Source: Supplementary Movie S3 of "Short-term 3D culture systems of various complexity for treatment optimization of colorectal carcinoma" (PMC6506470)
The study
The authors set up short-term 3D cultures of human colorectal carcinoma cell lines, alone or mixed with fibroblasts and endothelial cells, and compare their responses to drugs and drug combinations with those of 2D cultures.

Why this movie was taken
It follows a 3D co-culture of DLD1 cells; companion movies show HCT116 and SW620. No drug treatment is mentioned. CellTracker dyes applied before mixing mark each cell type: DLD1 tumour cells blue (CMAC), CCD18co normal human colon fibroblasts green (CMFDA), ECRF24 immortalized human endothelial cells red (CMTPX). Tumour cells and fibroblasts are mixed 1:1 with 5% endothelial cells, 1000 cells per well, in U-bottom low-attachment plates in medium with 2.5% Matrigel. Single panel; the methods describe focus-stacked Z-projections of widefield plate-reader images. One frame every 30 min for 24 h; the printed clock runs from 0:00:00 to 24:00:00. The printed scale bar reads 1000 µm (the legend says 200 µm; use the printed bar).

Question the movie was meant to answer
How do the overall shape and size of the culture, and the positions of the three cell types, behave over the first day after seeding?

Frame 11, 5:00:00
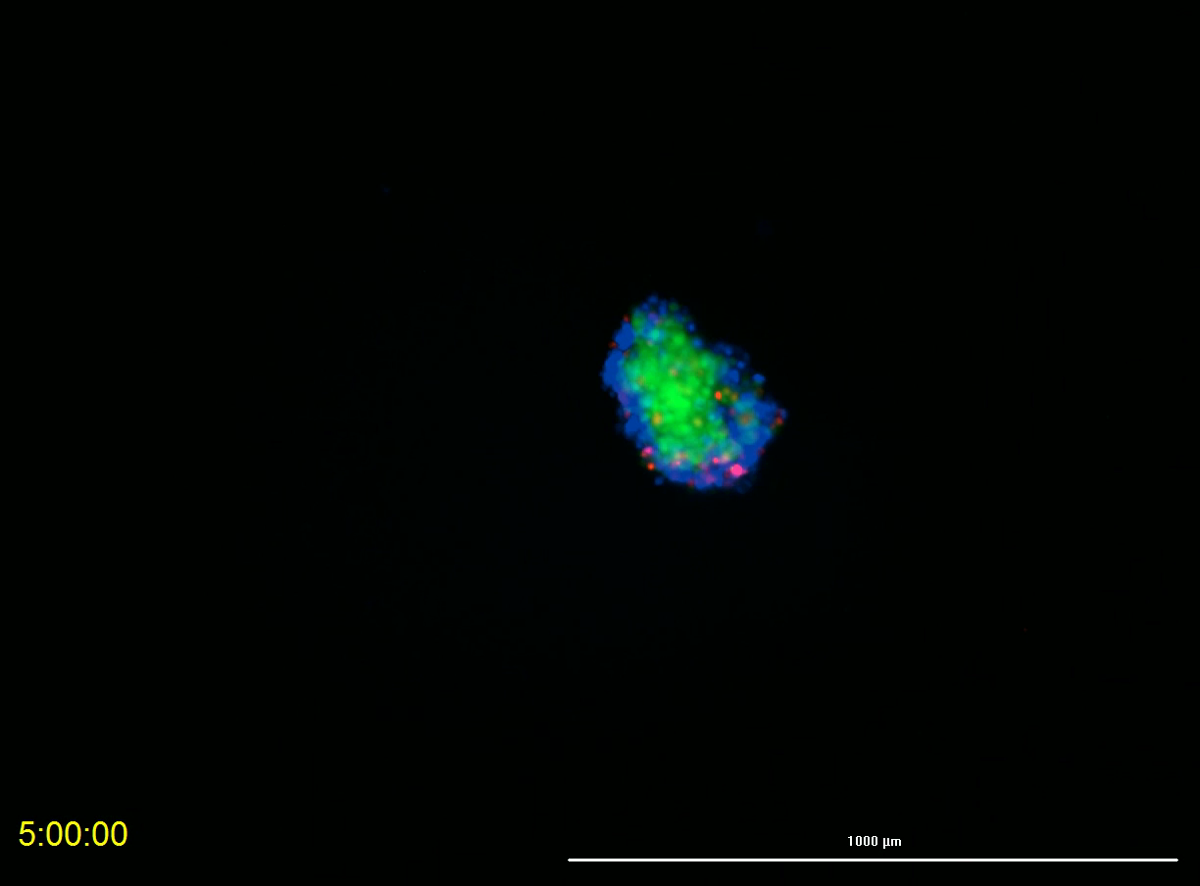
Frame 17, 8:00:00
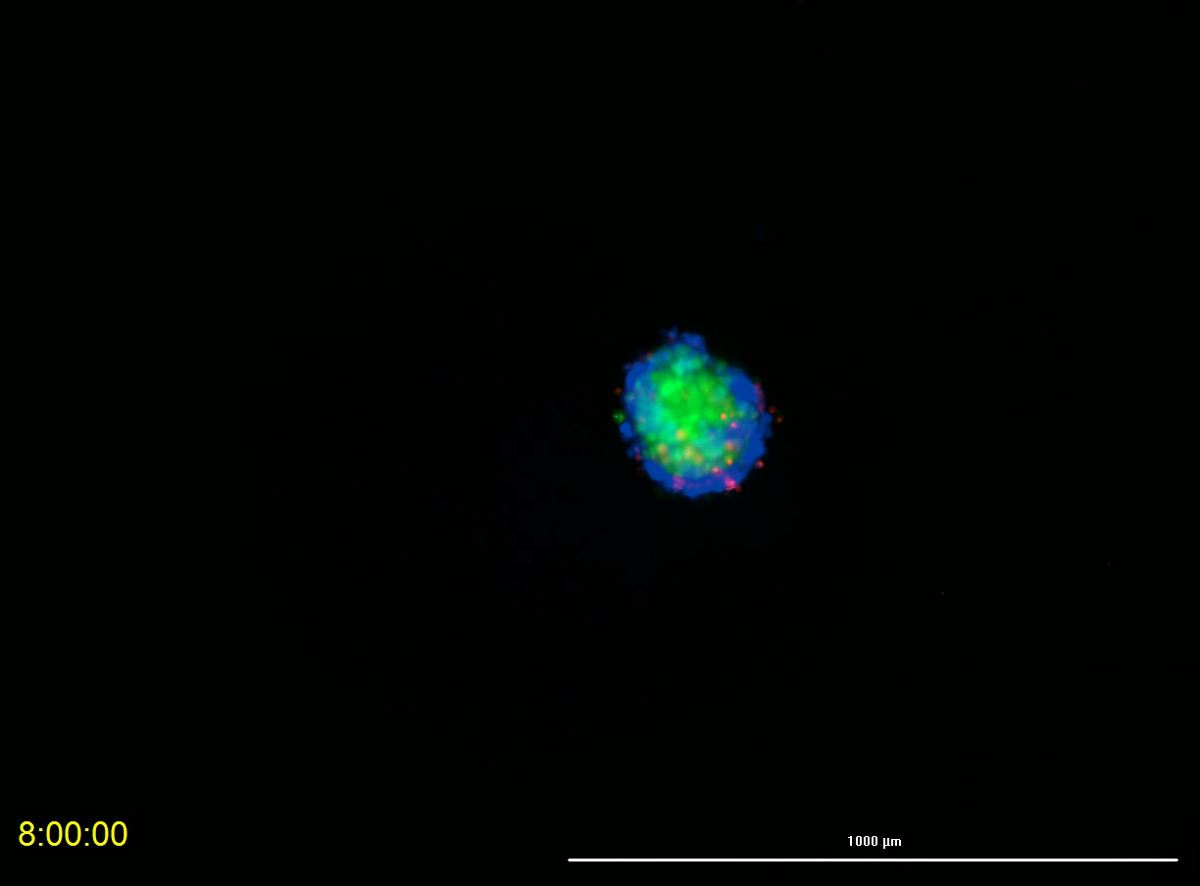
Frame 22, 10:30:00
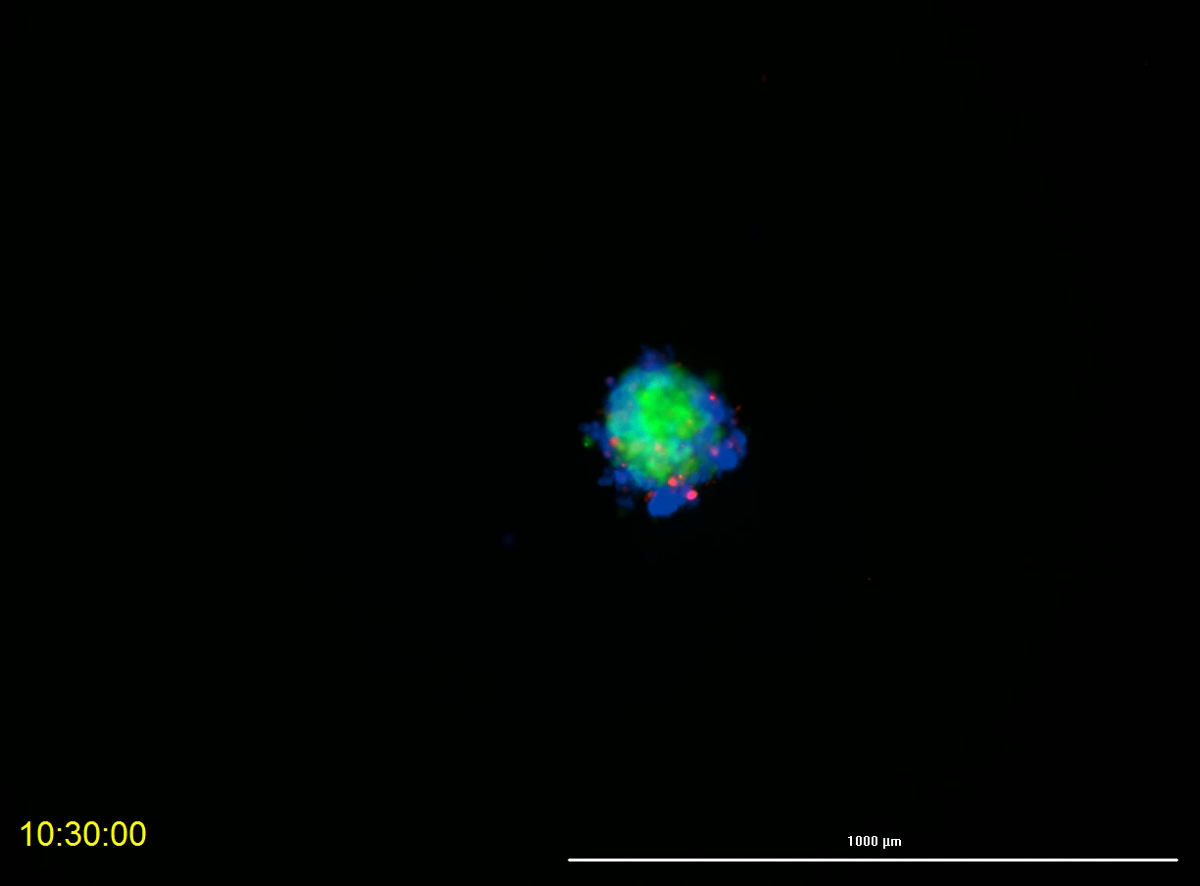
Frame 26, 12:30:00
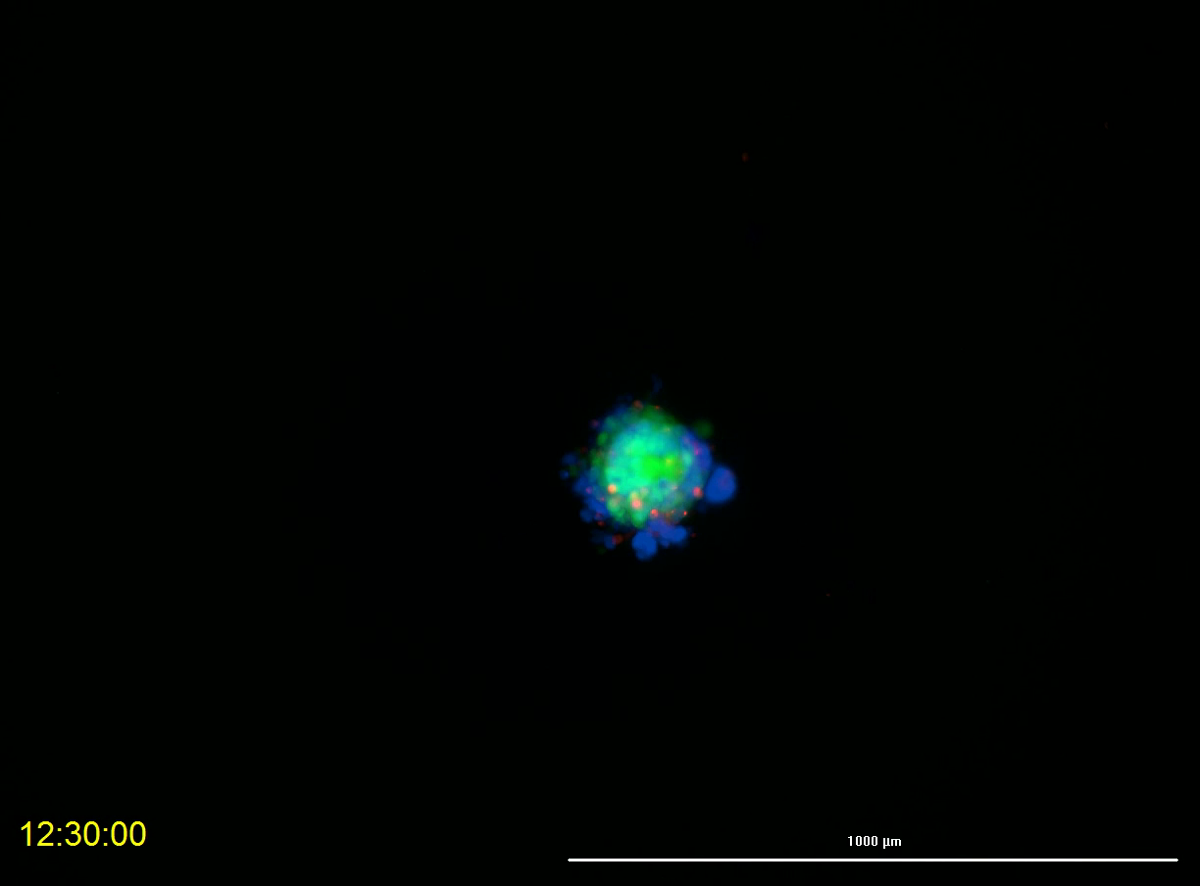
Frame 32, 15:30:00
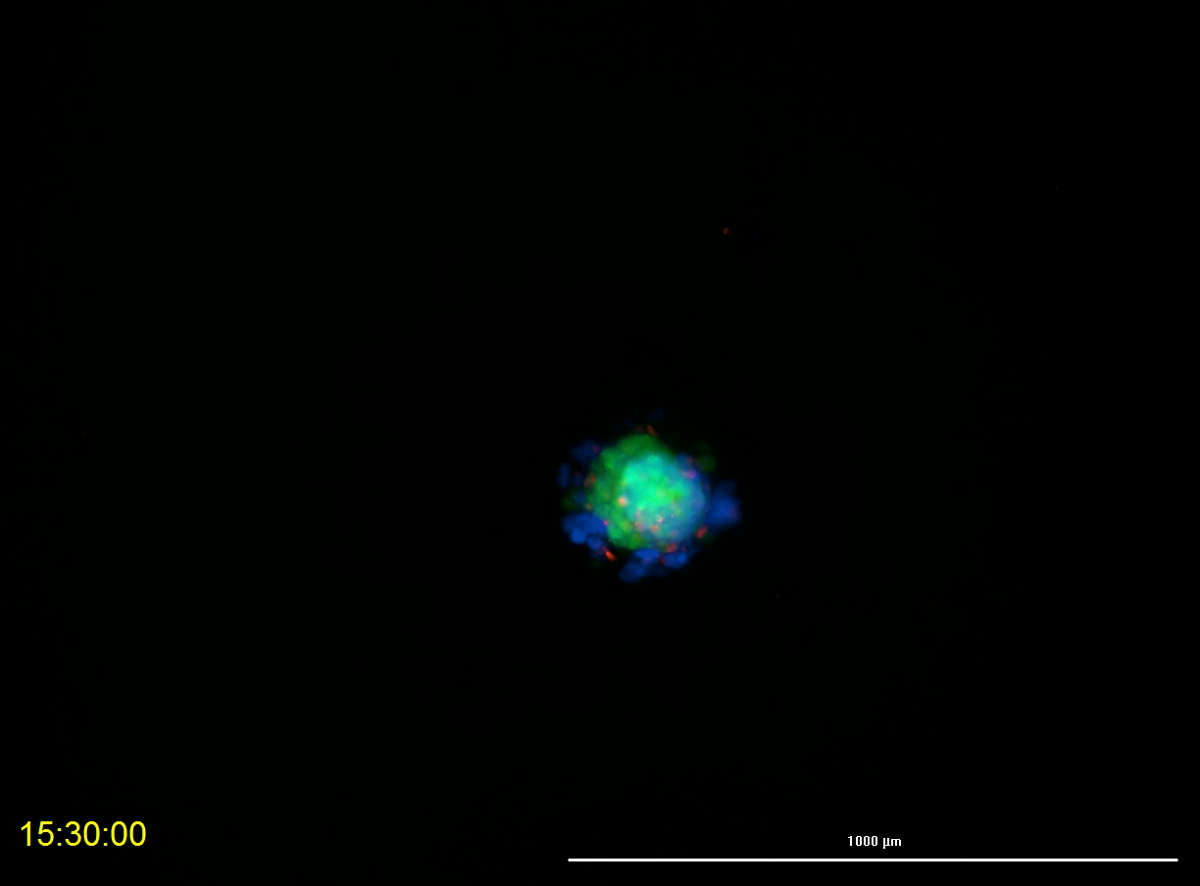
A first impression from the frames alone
CMAC signal closes over the fibroblast core from its edges, like an epithelial sheet closing a hole. Frames: the CMAC-poor window over the CMFDA core narrows from about 110 µm (8:00) to 50 µm (12:30) and is nearly gone by 15:30. It stays fairly sharp-edged and ends off-centre, toward the flank nodule. Several CMTPX spots on the lower core keep roughly the same place on it from about 11:30 to 16:00, so a large roll bringing a different face into view is less likely. Inference: a cohesive DLD1 layer may spread over or under the fibroblasts at roughly 5-10 µm/h per edge, by wetting or a contractile margin. Dye leakage should blur the border rather than move it. The same tumour population forms nodules elsewhere, so two opposite behaviours may coexist. Depth is unresolved, and focus stacking could favour one plane as the aggregate thickens.

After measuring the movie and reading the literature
Tumour-cell ring closes over a fibroblast ball
In the one DLD1 culture filmed, the tumour-dye-poor gap over the fibroblast ball shrank from about 85 to 12 micrometres between 11:00 and 16:00 by inward movement of its edge, but the images cannot show whether a tumour-cell sheet covered the ball, or by what mechanism.

What cannot be tested comes first. This is one DLD1 well, seen as a focus-stacked widefield projection. It holds no depth, no junction or myosin label and no dye control. Whether a cell sheet lies over the fibroblasts, and what would drive it, are untested.

What is seen: when tumour cells and fibroblasts round up together, the fibroblasts form a central ball and the tumour cells a rim. Between 11:00 and 16:00 the tumour-dye-poor gap over the ball shrinks from 85 to 12 µm. The first reader's larger opening at 8:00 is irregular and not a closed hole. Until about 12:30 the border moves inward while the gap's floor stays flat. Later the floor rises and the border softens, so the last 30-40 µm could be blur. The exact end depends on the threshold.

Is it display? Simulated blur alone does not close the gap. Blur with higher gain does, but makes the floor too bright and pushes the outer edge out. Is it shrinkage of the whole ball? Core texture contracts about 17%, and 5 of 7 tracked endothelial spots approach the gap's centre, by a median 16% over all seven. The gap shrinks 81%. Is it rolling? One hand-tracked spot moves with the gap by about 40 µm, and 2 of 7 automatic tracks shift likewise, but five do not. Simple tilting predicts the wrong shape change. Rolling may contribute and an irregular belt is not excluded.

Evidence against an epithelial sheet closing a hole: tumour-positive area near the core falls, the left flank is uncovered, and coverage drops again by 24 h. Other DLD1 co-cultures in the paper are lobed. My earlier claim that the ring contracts at constant area did not survive: away from the nodules the outer edge barely moves, and area rises or falls with threshold. Spreading and contraction cannot be separated.

The closing gap appears in 1 of 1 DLD1 wells, 0 of 1 HCT116 and 0 of 1 SW620, too few to call a cell-line difference. The paper shows fibroblasts central at later days but does not describe the closure in the text and figures I read. Time-lapse of epithelial tumour cells forming a shell over a fibroblast core is already published, and fibroblast cores are common. I judge this a real moving border and probably, at about 50%, a new case of partial engulfment. Only its timing in this one well is new.

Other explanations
1. Roll or change of visible face (sole cause about 17%). FOR: hand-tracked spot A and the hole both shift about 40 µm relative to the green centroid in frames 23-32; 2 of 7 automatic tracks also shift (+43, +28 µm). AGAINST: 5 of 7 tracks shift only -4 to +5 µm, though three of these lie near the limb where a roll shows little, and protruding fibroblasts could move the centroid. A one-sided 84-µm hole tilted 40 degrees stays 73 µm. A belt open at both poles would appear closed by 30 degrees, but should narrow along the roll and stay centred; the hole narrowed more across it (x 95 to 51, y 100 to 31 µm by frame 28) and moved. Ideal sphere only; an irregular belt is not excluded. The first reader's 'spots stay put' is thus neither upheld nor refuted.
2. Display clipping, thickening or out-of-focus light (about 18%). FOR: widefield focus stack, clipped blue, hidden low levels, rising floor and softer edge after 13:00. AGAINST: the blur/gain simulation misses floor and outer edge; the flank nodules dim. Simulation starts from clipped data and cannot model new depth. It may account for the last 30-40 µm.
3. Fibroblast compaction alone (about 5%). FOR: 17% strain; 5 of 7 landmarks converge. AGAINST: far too small.
4. CMAC leakage into fibroblasts (about 10%). FOR: no single-dye control, hidden low levels. AGAINST: sharp edge and flat floor to 12:30; exposed left fibroblasts stay green.

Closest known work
Nearest, opened in part: PMC12608614, time-lapse every 2.75 h of skin-cancer cells with CMFDA-labelled fibroblasts; E-cadherin-positive cells form a shell over a fibroblast core, E-cadherin-negative cells mix; it also cites SW620 enveloping a fibroblast core on chitosan, which differs from the SW620 movie here (0.13 inner coverage at frame 35). Left as new: only the timing and shape of one closing gap in one DLD1 well.
PMC13684131 (opened in part): epithelial cancer lines give fibroblast cores, mesenchymal ones mix; endpoint images in the passages read, no colorectal lines there.
PMC11464915 (opened in part): co-seeded ovarian spheroids with fibroblast-enriched core.
PMC10771845 (opened in part): fibroblasts added to preformed HCT116 spheroids cluster.
PMC6056662 (opened in part): colorectal tri-culture; no closure in the passages returned.
PMC4309897 (listing only, not opened): gap closure over non-adherent areas in flat sheets.

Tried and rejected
Withdrawn from the first version: 'the ring contracts rather than spreads, at constant area'. It rested on a whole-circle measure contaminated by nodules; left/top sectors show an almost fixed outer edge and a threshold-dependent area. Also narrowed: 'a roll of 25-40 degrees occurred', since only 2 of 7 automatic tracks shift with the hole.
Failed or weak runs: automatic hole tracking lost the hole after frame 25, rerun with seeds; first landmark script failed, replaced. Spot B is unreliable: hand track +10 µm, an automatic track starting near it +43 µm. Linking in a check is done in hole-centred coordinates, which biases tracks towards moving with the hole. Ten searches of titles and abstracts at most; the eight run returned no description of this closure.

